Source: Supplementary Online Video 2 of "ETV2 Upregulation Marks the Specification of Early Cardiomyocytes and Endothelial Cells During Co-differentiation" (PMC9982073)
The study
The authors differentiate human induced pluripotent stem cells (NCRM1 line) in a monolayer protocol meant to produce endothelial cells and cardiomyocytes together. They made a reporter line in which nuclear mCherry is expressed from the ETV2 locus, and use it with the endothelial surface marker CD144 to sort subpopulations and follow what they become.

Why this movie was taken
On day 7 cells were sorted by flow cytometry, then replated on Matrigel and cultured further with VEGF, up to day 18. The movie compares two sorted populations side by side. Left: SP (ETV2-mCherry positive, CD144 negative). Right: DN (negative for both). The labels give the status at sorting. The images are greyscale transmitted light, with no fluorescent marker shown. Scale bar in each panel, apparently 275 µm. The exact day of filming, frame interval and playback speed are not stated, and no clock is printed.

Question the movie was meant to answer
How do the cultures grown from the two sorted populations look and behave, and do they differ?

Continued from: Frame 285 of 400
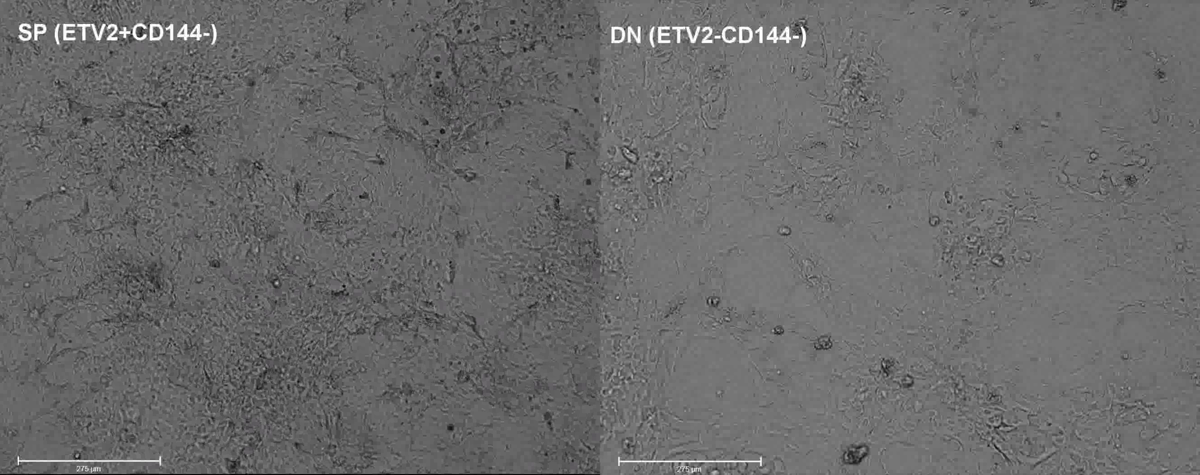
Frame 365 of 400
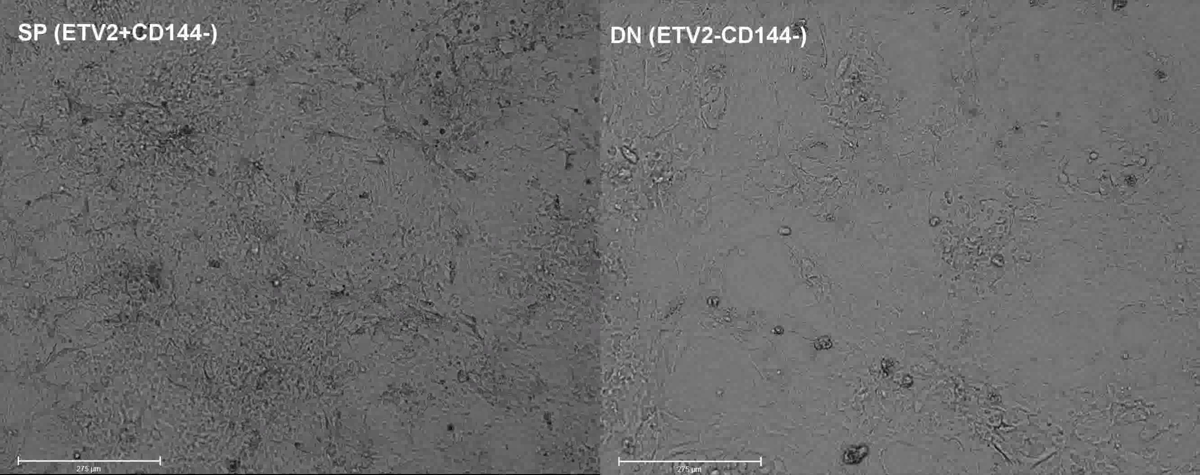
The SP cardiomyocytes keep beating with no visible decline: after three more cycles, the rounded dark cell, its bright neighbour and both dense patches return to nearly the same recovery state, within a few micrometres. The latest swing again spans about 27 µm, and the network of strands is unchanged, so each contraction appears elastically reversible.

Recovery is two-phased. The rounded cell regains about two-fifths of its excursion after the peak, slows to less than half that speed, then steps toward the upper patch as the outer flank of that patch shortens, just before the patch itself clearly crowds. The first phase fits elastic recoil after calcium is cleared from the sarcomeres; the late step is probably a pull from cells activated slightly earlier, though calcium was not imaged. The slow phase makes matching by eye imprecise, so a small rate change could be missed.

The DN clusters contract twice more, starting near frames 309 and 350, and are relaxing at frame 365. The same cells shift in the same directions by 2-4 µm, again with the band around the dark clumps last, so this culture's slower rhythm is as stable as that of SP.

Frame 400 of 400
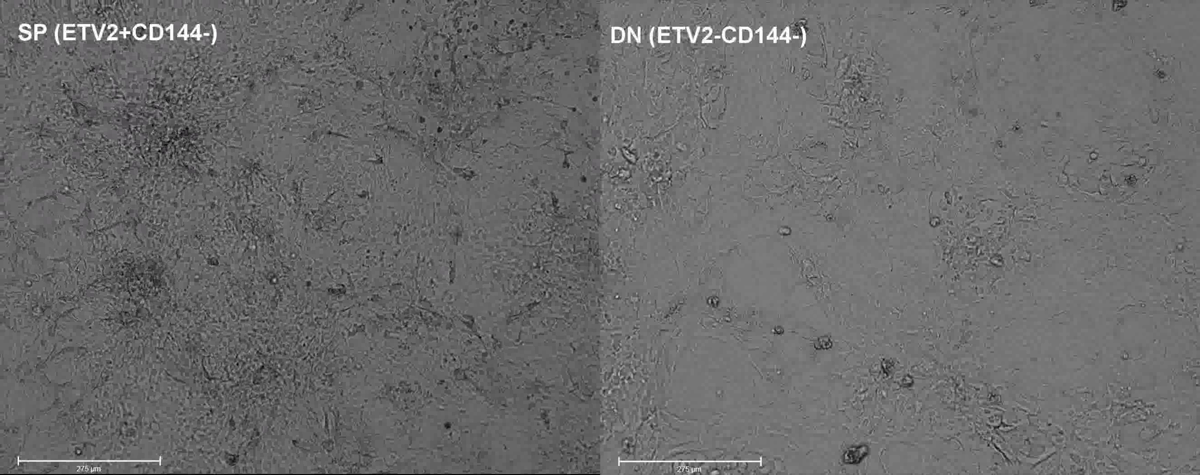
The SP cardiomyocytes complete one more beat and are contracting again as the movie ends. From full excursion, the rounded dark cell recovers about two-fifths of its 27 µm swing, slows, then steps toward the upper patch just before that patch crowds. By the last frame it has turned back by roughly 10 µm. This again supports two-phased recovery, with cells on the outer flank of the upper patch probably pulling first.

The crowded area beyond the lower patch also tightens in each beat, by about 8% and after both dense patches, and weaker strain reaches the strands farther across the layer. Much of the sheet is therefore strained in turn, by active shortening or by transmitted pull.

The DN clusters relax, rest and then contract again from about frame 387, near their peak as the movie ends. Both sorted populations thus probably yielded cardiomyocytes. Activating ETV2 by day 7 did not commit all SP cells to endothelium, and DN cells could reach a contractile fate without the two markers at sorting. Without lineage markers, the identities of beating and non-beating cells stay inferred, and one field per population cannot say which yields more cardiomyocytes.

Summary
Both cultures beat, most likely because both contain cardiomyocytes, but very differently. The SP-derived cells form a connected layer in which a contraction passes from the outer flank of the upper dense patch, through that patch (tightest at frames 17-18), the lower patch (18-19) and the crowded area beyond (21-22), each losing about 7-14% of its area. The layer then recoils more slowly (frame 35) and contracts again (frame 44). This happens 16 times, about every 25 frames, with no loss of amplitude. A rounded cell between these regions swings by about 27 µm and returns within a few micrometres, so the deformation is reversible. Calcium release would drive the shortening and its removal would permit recovery, although calcium was not imaged. The DN cells shorten only within their cell-rich clusters, moving 2-4 µm, about every 40 frames: one contraction is ending at frame 1 and ten more begin, the first at about frame 26 and the last at about 387. The smooth DN areas stay still. Beats per minute are unknown.

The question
The movie shows a difference of degree, not of beating against stillness. SP cells form a dense, nearly continuous layer that moves as a sheet (contracted at frame 20, recovering at 35 and 233, contracting again at 44 and 400). DN cells are sparser and unevenly spread; their clusters contract weakly (peaks near frames 39, 79, 121 and 241, with rest between), easily missed by eye. If both panels play at the same speed, SP beats about 1.6 times as often. The kymograph samples only SP. ETV2 expression at day 7 therefore probably did not restrict all SP cells to endothelium, and DN cells probably also yielded cardiomyocytes. Identity is unproven without markers, endothelial cells cannot be recognised, and one field per population cannot separate lineage from density, survival or attachment.

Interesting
First, the SP contraction travels: its onset takes about 5 frames, a fifth of a beat, to cross roughly 0.6 mm. Control iPSC-cardiomyocyte monolayers in other work conduct at about 9-11 cm/s (PMC7844414), which would cross that distance almost at once. I am confident of the order, less of its cause: weak electrical coupling through mixed non-muscle cells, or mechanical triggering. Calcium or voltage imaging, with gap-junction block or a cut between patches, would separate them.

Second, the rounded cell recovers in two phases, and its late step coincides with shortening of the outer flank of the upper patch. I am fairly sure this is a pull by early-activated cells. Calcium imaging with traction-force microscopy, before and after blebbistatin, could test it.

Third, DN clusters also contract in sequence, with the band around the dark clumps last, on a rhythm of their own. They may descend from cardiac progenitors that never activated ETV2, from cells that had already switched it off, or from imperfect sorting; this is a guess. ETV2 lineage tracing, with cardiac troponin T and CD144 staining and matched seeding density, would distinguish them and show whether the difference in beating is intrinsic.

